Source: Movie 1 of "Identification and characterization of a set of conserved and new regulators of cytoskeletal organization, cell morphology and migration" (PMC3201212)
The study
The authors start from genes picked in a Drosophila cell RNAi morphology screen, knock down their human counterparts with pools of four siRNAs in cultured human cells, and examine cell shape, the cytoskeleton and migration. One of the tests is a scratch wound assay, in which a gap is scraped in a cell monolayer and filmed.

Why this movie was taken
It is the control for a set of scratch wound movies of knockdown cells. The cells are PC3, a human prostate cancer line, transfected with a pool of four non-targeting siRNAs in a 96-well plate. After 72 h the monolayer was scratched through the centre of the well with a micropipette tip and washed twice. Single panel, phase contrast, 10x objective, no fluorescent marker. Images were taken every 30 min for 16 h (32 frames in the file). No clock or scale bar is visible in the first and last frames. The cell-free area between the two cell sheets in the first frame is the scratch wound.

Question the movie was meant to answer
How do control cells at and behind the wound edges behave over time, in shape, contact with neighbours and movement, and what happens to the gap?

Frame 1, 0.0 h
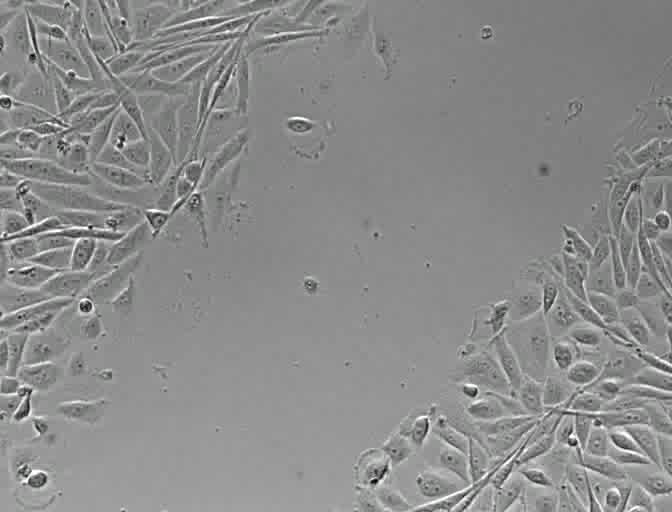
PC3 cells are prostate cancer cells of epithelial origin that adhere to one another only loosely; many PC3 lines lack alpha-catenin, which links cadherins to actin. In a confluent sheet, neighbours restrict one another's protrusion. Scraping gives edge cells a free side, where Rac- and Arp2/3-driven actin assembly can push out a lamellipodium, new integrin adhesions can grip the substrate, and myosin II can pull the rear forward. Non-targeting siRNAs load the RNAi machinery without an intended target, so this movie sets the baseline for how far, how fast and how cohesively the cells move when no gene is deliberately knocked down.

The culture has just been wounded and is still largely unpolarised toward the gap. Behind both edges the cells are crowded, and many are spindle-shaped and bundled side by side, some lying along the margin rather than pointing into the space. The margins are ragged, with partly detached cells and scattered remnants beside them, probably torn off by the tip. Some edge cells, and a lone cell stranded in the wound, already have thin, flat skirts, either early lamellae or cytoplasm left spread after scraping. The few rounded, phase-bright cells could be dividing, loosened or dying; one frame cannot tell, nor can it show movement.

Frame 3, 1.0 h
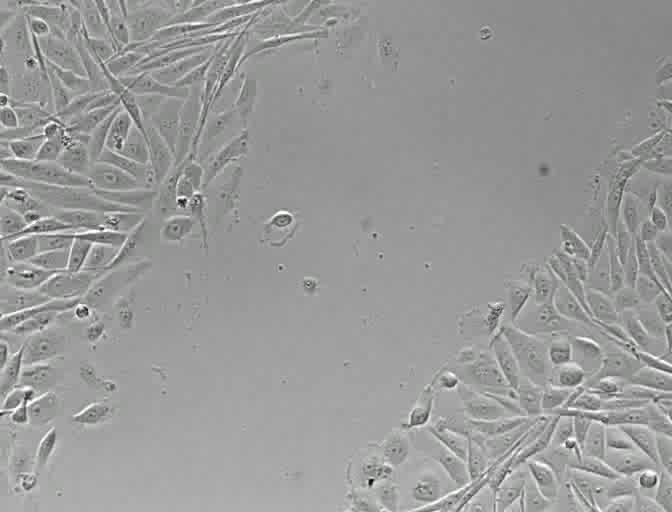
The cells are already motile, but each works largely on its own and neither sheet has made a clear collective advance. The lone cell in the gap travels steadily in both half-hours with its broad, thin skirt ahead and its nucleus behind. That settles the earlier doubt for this cell: the skirt is a working lamella, probably extended by Arp2/3-driven actin assembly while myosin II pulls the body after it. The cell moves mostly along the wound, so free space permits migration without dictating its direction.

At the margins, cells are re-gripping the substrate. One pinched, angular cell at the left edge compacts, then spreads flat on its free side, suggesting adhesion turnover. Opposite it, an edge cell rounds and then stretches out again by 1 h, apparently joined to a rounded neighbour by a thin strand. Rounding here can thus be brief and reversible, not necessarily division or death. Spindle bundles behind both edges largely keep their alignment, probably still confined by crowding.

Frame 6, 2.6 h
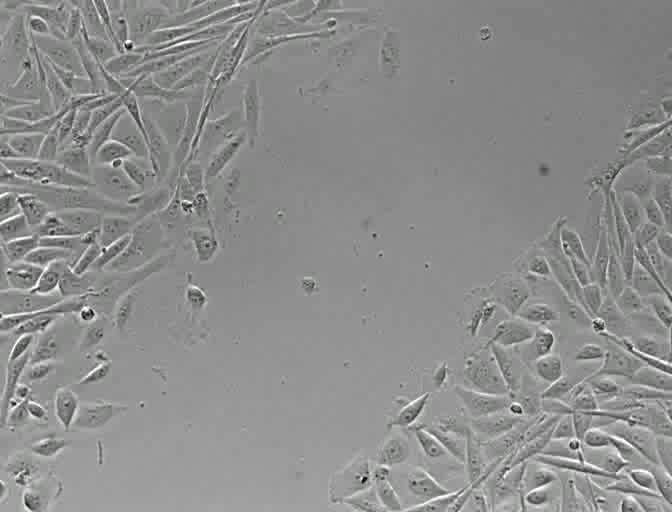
Protrusion is now widespread at the wound edges, but it has opened few routes inward and the gap remains wide. On the right margin, edge cells spread thin lamellae over bare substrate, most clearly around the angular cell and in the low, ragged part of the front. The left margin advances cell by cell, with one edge cell moving its whole body forward. Probably Rac-driven actin assembly is outpacing rear traction and cell-body movement.

The lone cell never stalls: it heads back toward the left sheet, away from open space, then swings its lamella along the margin. Contact repulsion could explain the turn, but so could spontaneous repolarisation, since no clear collision is visible.

The pair of edge cells linked by a strand has separated, consistent with weak adhesion. Behind the right front, compact cells change shape and shift among their neighbours, so crowding does not immobilise the sheet. The aligned spindle bundles largely persist.

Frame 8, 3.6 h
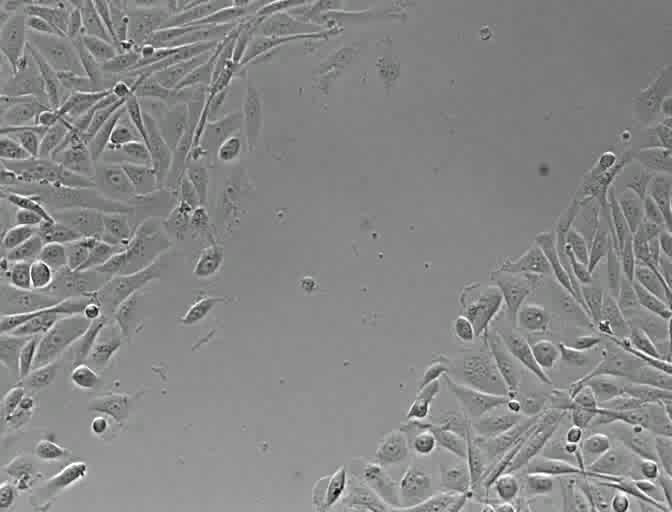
The cells are alternating between spread and contracted states, so plenty of shape change yields only patchy advance. The lone cell loses its broad lamella by 3.1 h and re-extends as a thin-tipped spindle with little net travel, so its steady migration, described earlier, has now paused. Contraction outpacing Arp2/3-driven protrusion, perhaps with lost front adhesion, would explain the collapse.

Low on the right front, one cell moves its body toward its leading skirt as the skirt's edge creeps farther into the gap: rear traction is catching up with protrusion. Higher on that margin, cells spread thin lamellae over bare substrate.

Compact, phase-bright cells are now more noticeable in both sheets. One left-edge cell goes from spindle to round between 3.1 and 3.6 h, which could be mitotic entry or transient loss of adhesion. A tightly apposed bright pair behind that edge is not a division: the same two cells already lay side by side, each with its own nucleus, at 2.1 to 3.1 h, and they only become more compact together. The spindle bundles persist, and the gap stays wide, with roughly a tenth of its cell-free area filled.

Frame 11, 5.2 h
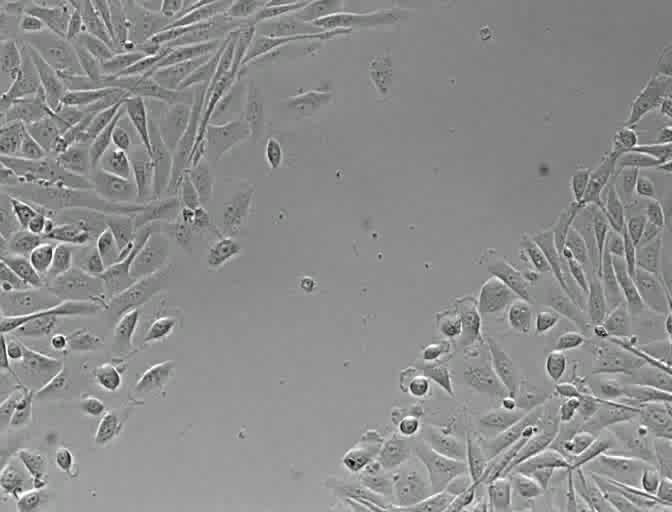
The left sheet is losing its continuous margin: cells peel off singly into the gap instead of pulling neighbours along. High on that edge, a compact cell starts slowly, then steps clear of the sheet by 5.2 h. Lower down, several cells now sit apart, which fits weak cadherin adhesion.

Direction is still unreliable. The lone cell spreads, rounds almost completely by 4.6 h, then apparently re-elongates beside the left margin, losing ground. The low right-front cell I described as advancing has moved along the margin and back toward its sheet, so its gain was temporary. Its neighbours bear ruffled skirts around rounded bodies, probably active Arp2/3-driven protrusion without enough stable adhesion or polarity for forward travel.

The bright pair behind the left edge loosens and reshapes as two ordinary neighbours, so compaction there was reversible. The cell that rounded at that edge can no longer be told from those around it, but its small group still holds four cells, as it did before the rounding; re-spreading therefore fits better than division.

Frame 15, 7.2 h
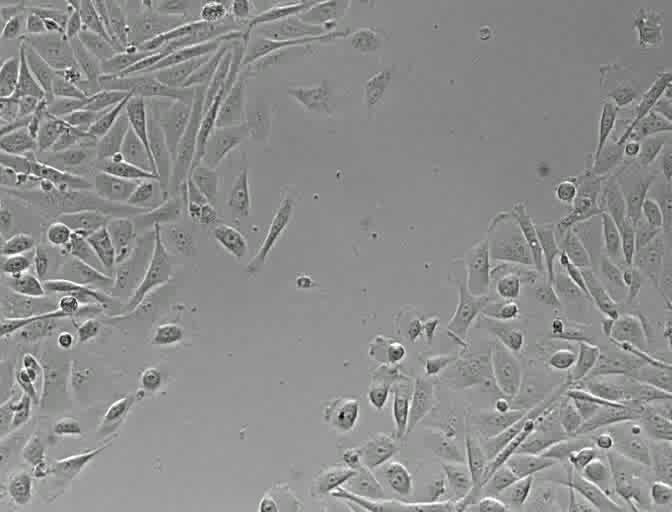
The cells still migrate as individuals, and they now split into those that gain ground and those that do not. At the low right front, one cell advances in small steps behind a broad, ruffled lamella and stands clear of its sheet by 7.2 h, so here protrusion and rear traction have stayed coupled. Higher on that margin, flat cells spread thin lamellae farther into the gap, making a modest local advance.

On the left, a detached cell apparently fans out far into the gap by 5.7 h, then turns back and ends near its start: fast movement without persistent polarity. The compact cell that left the upper edge drifts along the wound, then stretches into a long spindle.

A little behind the lower left margin, a cell that is a smooth sphere at 5.7 h becomes a tight doublet of two smaller spheres by 6.2 h, very probably cytokinesis: together they hold roughly the volume of the one. Another cell rounds in the gap from 6.2 h without dividing yet. A granular, blebbed-looking cell at 6.2 h draws up into a sphere by 6.7 h and stays round, so it may be dying or losing its grip. The upper spindle bundles persist and the gap stays wide, with about three quarters of its area still free.

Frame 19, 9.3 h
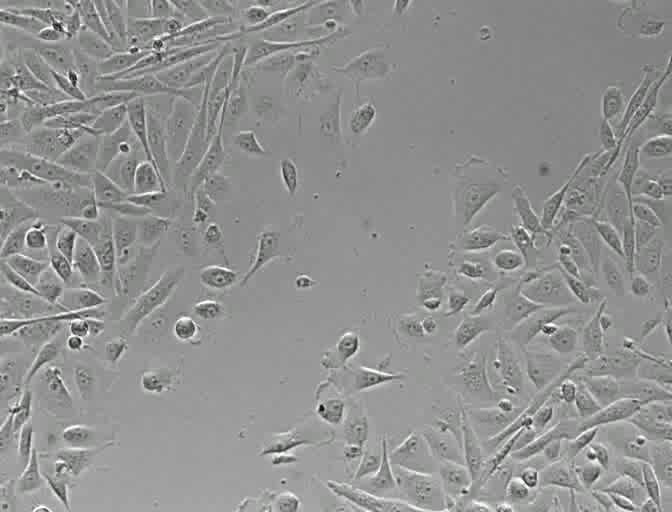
The gap is narrowing locally, in its middle and lower parts, because single cells wander in from both sides; no linked front pushes forward. On the right, the flat cell on the upper part of the front comes away from its neighbours by 8.8 h and fans out a broad, ruffled lamella, its body following into open space. Lower down, a compact cell with a thin skirt walks inward at every time point, so some cells do sustain polarity, while the cell I called advancing earlier now barely moves.

On the left, an angular cell steps off the margin, and the long spindle shortens and crawls back up along the wound. Another cell high in the gap stretches thin at 8.3 h, then is compact by 8.8 h, consistent with myosin-driven rear retraction.

The cell rounded in the gap since 6.2 h apparently flattened and moved by 7.7 h, arguing against mitosis then. It, or a neighbour, is a bright sphere from 8.8 h, possibly mitotic, still undivided. The spindle bundles persist.

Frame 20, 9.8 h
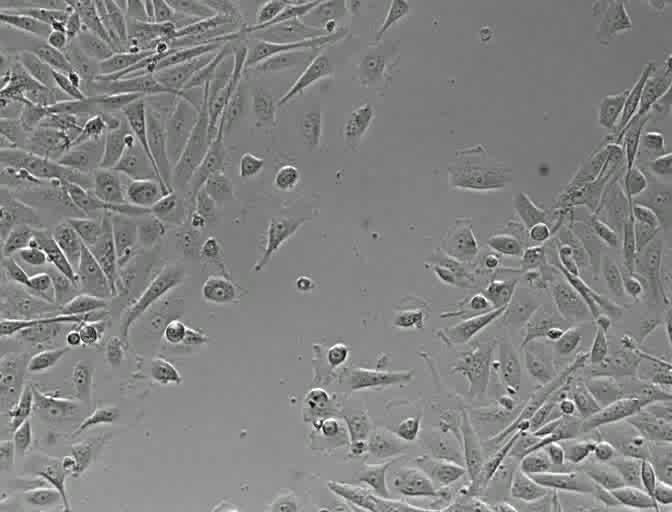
The gap cells keep steering themselves, and speed still does not mean closure. The broad-fanned cell off the upper right front has slid roughly a nuclear length or more along the wound, its body now stretched crosswise behind a ruffled front. That shape suggests one wide, probably Arp2/3-driven lamella coupled to myosin II contraction at the rear, but most of its travel is parallel to the gap.

On the left, the angular cell frees its long tail from beside a neighbour and spreads a lamella into open space. Higher up, another cell loses its thin tail, again consistent with rear adhesion release. Low in the gap, a stretched cell apparently retracts toward the right-hand cluster, so gains remain reversible.

The bright sphere stays round after an hour. The small cell now against it is probably the neighbour just above, which has left its place, so I do not count this as division. A gap spindle has newly rounded, possibly entering mitosis.

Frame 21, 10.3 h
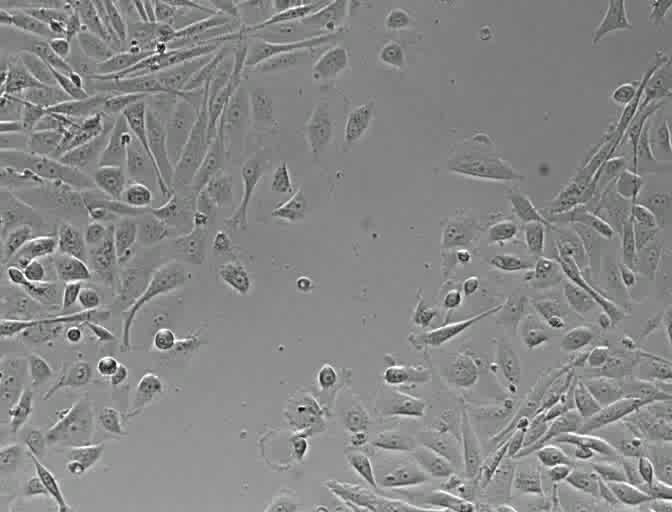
The cells turn over their shape quickly around several compact bodies, but only some convert this into ground gained. In the lower gap, one cell of the right-hand cluster throws a wide, thin, nearly circular lamella over bare substrate with its dense body behind, while its neighbour flattens; actin assembly is probably outrunning body traction. Nearby, a spindle pushes its tip farther inward, so closure again comes from individual cells.

Elsewhere, contraction dominates. Near the upper left margin, a spindle shortens into a broad body farther into the gap, consistent with tail release. The fanned cell off the right front stalls, its ruffled front reduced to a small bulge.

The newly rounded gap cell is gone, and two compact cells sit near its place. They could be daughters, but three cells occupied this patch before and three do now, so re-spreading and neighbour movement fit equally well. The older bright sphere remains undivided after about 1.5 h.

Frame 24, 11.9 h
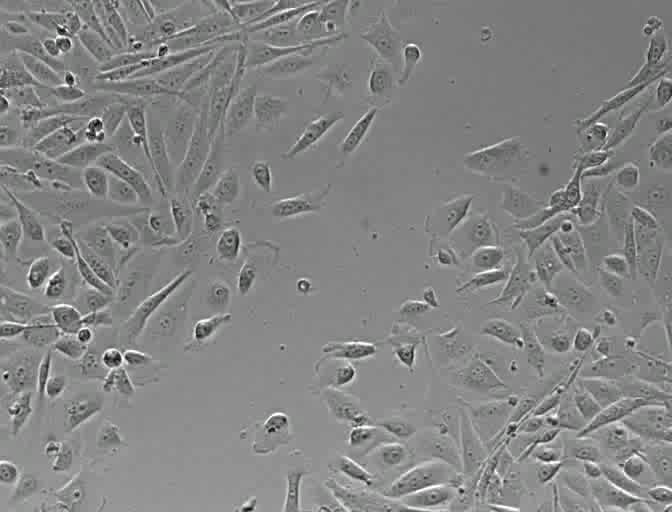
The gap is bridged furthest by single cells that keep one front. In its lower part, the spindle that was pushing inward travels steadily across every half-hour. Its rear stays put while its body moves on, so by 10.8 h it is drawn into a very long thread; the thread is shortening by 11.4 h and largely gone by 11.9 h. Front traction outlasted rear adhesion until the tail gave way, probably under myosin II tension. Nearby, the circular lamella collapses by 10.8 h as its cell body moves into that space, then the cell turns along the wound.

At the upper right margin, a spindle bundle that cells had assembled only since about 6 h breaks up in its lower part into shorter, bead-like cells, while slender spindles above stay aligned; bundles in the left sheet persist. The fanned cell re-spreads and reshapes with little net travel.

Rounding is mostly reversible. The gap sphere that had been round since 8.8 h stays so to 11.4 h, then two spread cells lie where it and its neighbour were, so it probably re-spread undivided. A high gap cell also rounds at 11.4 h and is spreading by 11.9 h. At the left edge, a second bright sphere stays round from 10.3 h while its neighbours rearrange. It is probably the granular cell that rounded by 6.7 h, which favours arrest, poor attachment or dying over ordinary mitosis.

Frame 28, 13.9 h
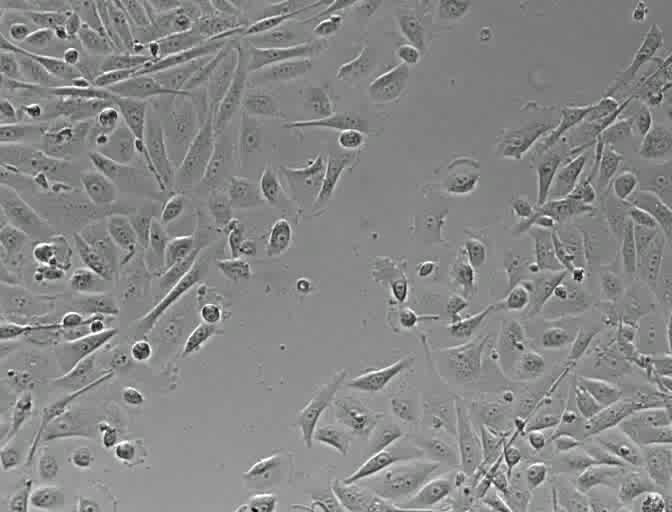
The middle of the gap narrows because single cells from both sides hold forward positions, while much of the cells' effort goes into travel that gains nothing. About half the original cell-free area remains. On the right, one cell climbs into open space with an arc-shaped lamella ahead of its body, and lower down another faces the gap with a wide, ruffled skirt, both probably Arp2/3-driven. The fanned cell off the upper right front loses ground: it flattens against the margin by 12.9 h and ends back among its neighbours. The cell furthest into the lower gap drifts along the wound.

At the left edge, a cell backs along the margin, paying out a long tail by 12.9 h. The tail shortens to a knobbed stub by 13.4 h, consistent with myosin-driven retraction, and the cell then doubles back. A neighbour beside that tail rounds by 13.4 h.

The left-edge sphere is still undivided about 3.5 h after 10.3 h, and probably about 7 h after it first rounded, making ordinary mitosis less likely than arrest, poor attachment or slow death.

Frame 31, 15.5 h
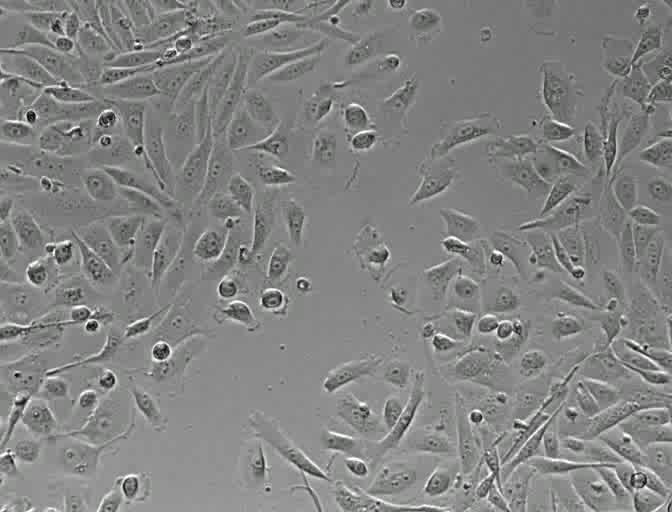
The control sheets near the end of the movie with the gap narrowed but open, because cells still enter singly and often steer along it; under half of the original cell-free area is left. The cell with the arc-shaped lamella keeps its front yet travels along the wound, then elongates. Nearby, the fanned cell re-forms a broad lamella and leaves the upper right margin again, so contact held it back only temporarily. Low in the gap, one forward spindle stretches thin until 15.0 h, then shortens back toward its sheet, consistent with myosin II contraction after adhesion release. A second long cell pushes a broad front inward by 15.5 h.

In the right sheet, a large sphere at 14.5 h becomes a close pair of smaller spheres by 15.0 h and stays paired: a second convincing division, with the same sequence as the left-edge doublet at 6.2 h. Proliferation therefore adds cells, but migration probably does most of the filling.

At the left edge, an elongated cell rounds, then regrows a lamella without dividing. The older sphere is undivided about 5 h after 10.3 h, and probably nearly 9 h after it first rounded, weakening ordinary mitosis further.

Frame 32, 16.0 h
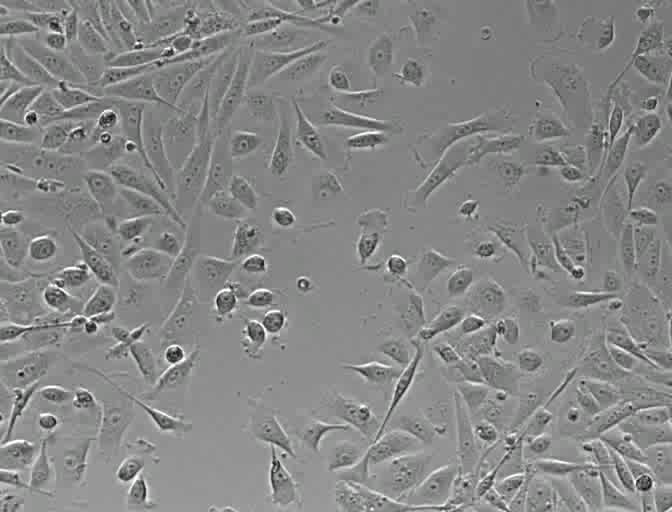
The cells finish the movie as they have behaved throughout: quick individual remodelling, no joined front, and a gap that is narrowed but open. The second long cell low in the gap shortens behind its broad inward-facing front, so its rear is now catching up, probably through adhesion release and myosin II contraction. At the left edge, a slim cell points a small front into free space while trailing a very long thread, a sign that rear adhesion lags behind front traction.

Contact still does not reliably separate cells: two right-hand gap cells come to lie side by side and elongate in parallel. The fanned cell above them enlarges its lamella.

The flat cell beneath the old sphere collapses into a narrow body, and the undivided sphere shifts gapward with it, favouring poor substrate attachment. Compact cells regroup along the middle left margin, but their identities are too uncertain to call division.

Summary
PC3 cells close a wound mainly as individuals: an edge cell extends a lamella (probably Rac- and Arp2/3-driven), grips the substrate and retracts its rear, probably by myosin II. Weak cadherin adhesion would explain why they rarely pull neighbours along; in other work PC-3 cells had little alpha-catenin and E-cadherin (PMC3864842).

At 0 h, crowded, spindle-rich sheets flank a wide gap holding one lone cell, already migrating by 1 h. Thin lamellae spread along the edges by 2.6 h, but cells alternate between spreading and contraction, so only about a tenth of the gap is filled by 3.6 h. From 3.6 to 7.2 h, cells leave the left margin singly, and many turn back or travel along the wound. By 9.3 h, single cells from both sides narrow the middle and lower gap. At 10.8–11.9 h, one inward-moving cell draws out and retracts a long tail. Close pairs at 6.2 and 15.0 h, each from a single sphere one frame earlier, are the best-supported divisions. At 16 h, outlying cells from opposite sides lie within a few cell lengths of each other across a narrowed, open gap.

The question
Edge cells flatten, form lamellae, detach and wander into the gap; their shape and direction change within one or two frames. Contacts are short-lived: cells separate, rejoin the margin or lie side by side. Behind the edges, cells stay crowded but still rearrange, and many spindle bundles persist. The gap narrows greatly without closing: roughly a third to under a half of its area is still free at 16 h. Both sides fill it about equally, and filling in the last 4 h is about twice as fast as in the first 4 h.

The movie answers the question clearly for edge behaviour and the gap (0, 3.6, 9.3, 11.9 and 16.0 h). It answers only partly for contact and for cells deep in the sheets, because crowding and 30 min intervals obscure identities. It cannot separate migration from proliferation quantitatively, show molecular causes, or establish variation between control wells.

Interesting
1. A left-edge cell stays spherical and undivided from 10.3 h to the end, and is probably the granular, blebbed cell that rounded by 6.7 h, so it may have been round for over 9 h. By contrast, a gap sphere round from 8.8 to 11.4 h probably re-spreads undivided. The persistence since 10.3 h is fairly certain, the link to the granular cell is probable, and the cause (mitotic arrest, poor attachment or dying) is a guess. Image a histone reporter and a membrane-integrity dye.

2. Cells often travel along the wound or turn back despite free space ahead. Polarity may be intrinsically unstable, or contact, substrate residue or scrape tracks may steer them; in other work PC-3 cells repel one another on contact through EphA, Vav2 and RhoA (PMC4058079). The turning is clear; the cause is a guess. Track cells every few minutes, comparing scratches with barrier-made gaps and sparse cultures, with a Rac or Cdc42 activity sensor.

3. Some spindle bundles present at 0 h, in the upper left sheet and deep in the lower right sheet, keep their line for 16 h, though they fray. The upper right bundle instead assembles along the free margin from about 6 h and partly breaks into shorter cells by 11.9 h. Crowding, residual adhesion or aligned matrix might stabilise the older ones. I am moderately sure of the difference. Stain N-cadherin, alpha-catenin and fibronectin, then vary density or restore alpha-catenin.

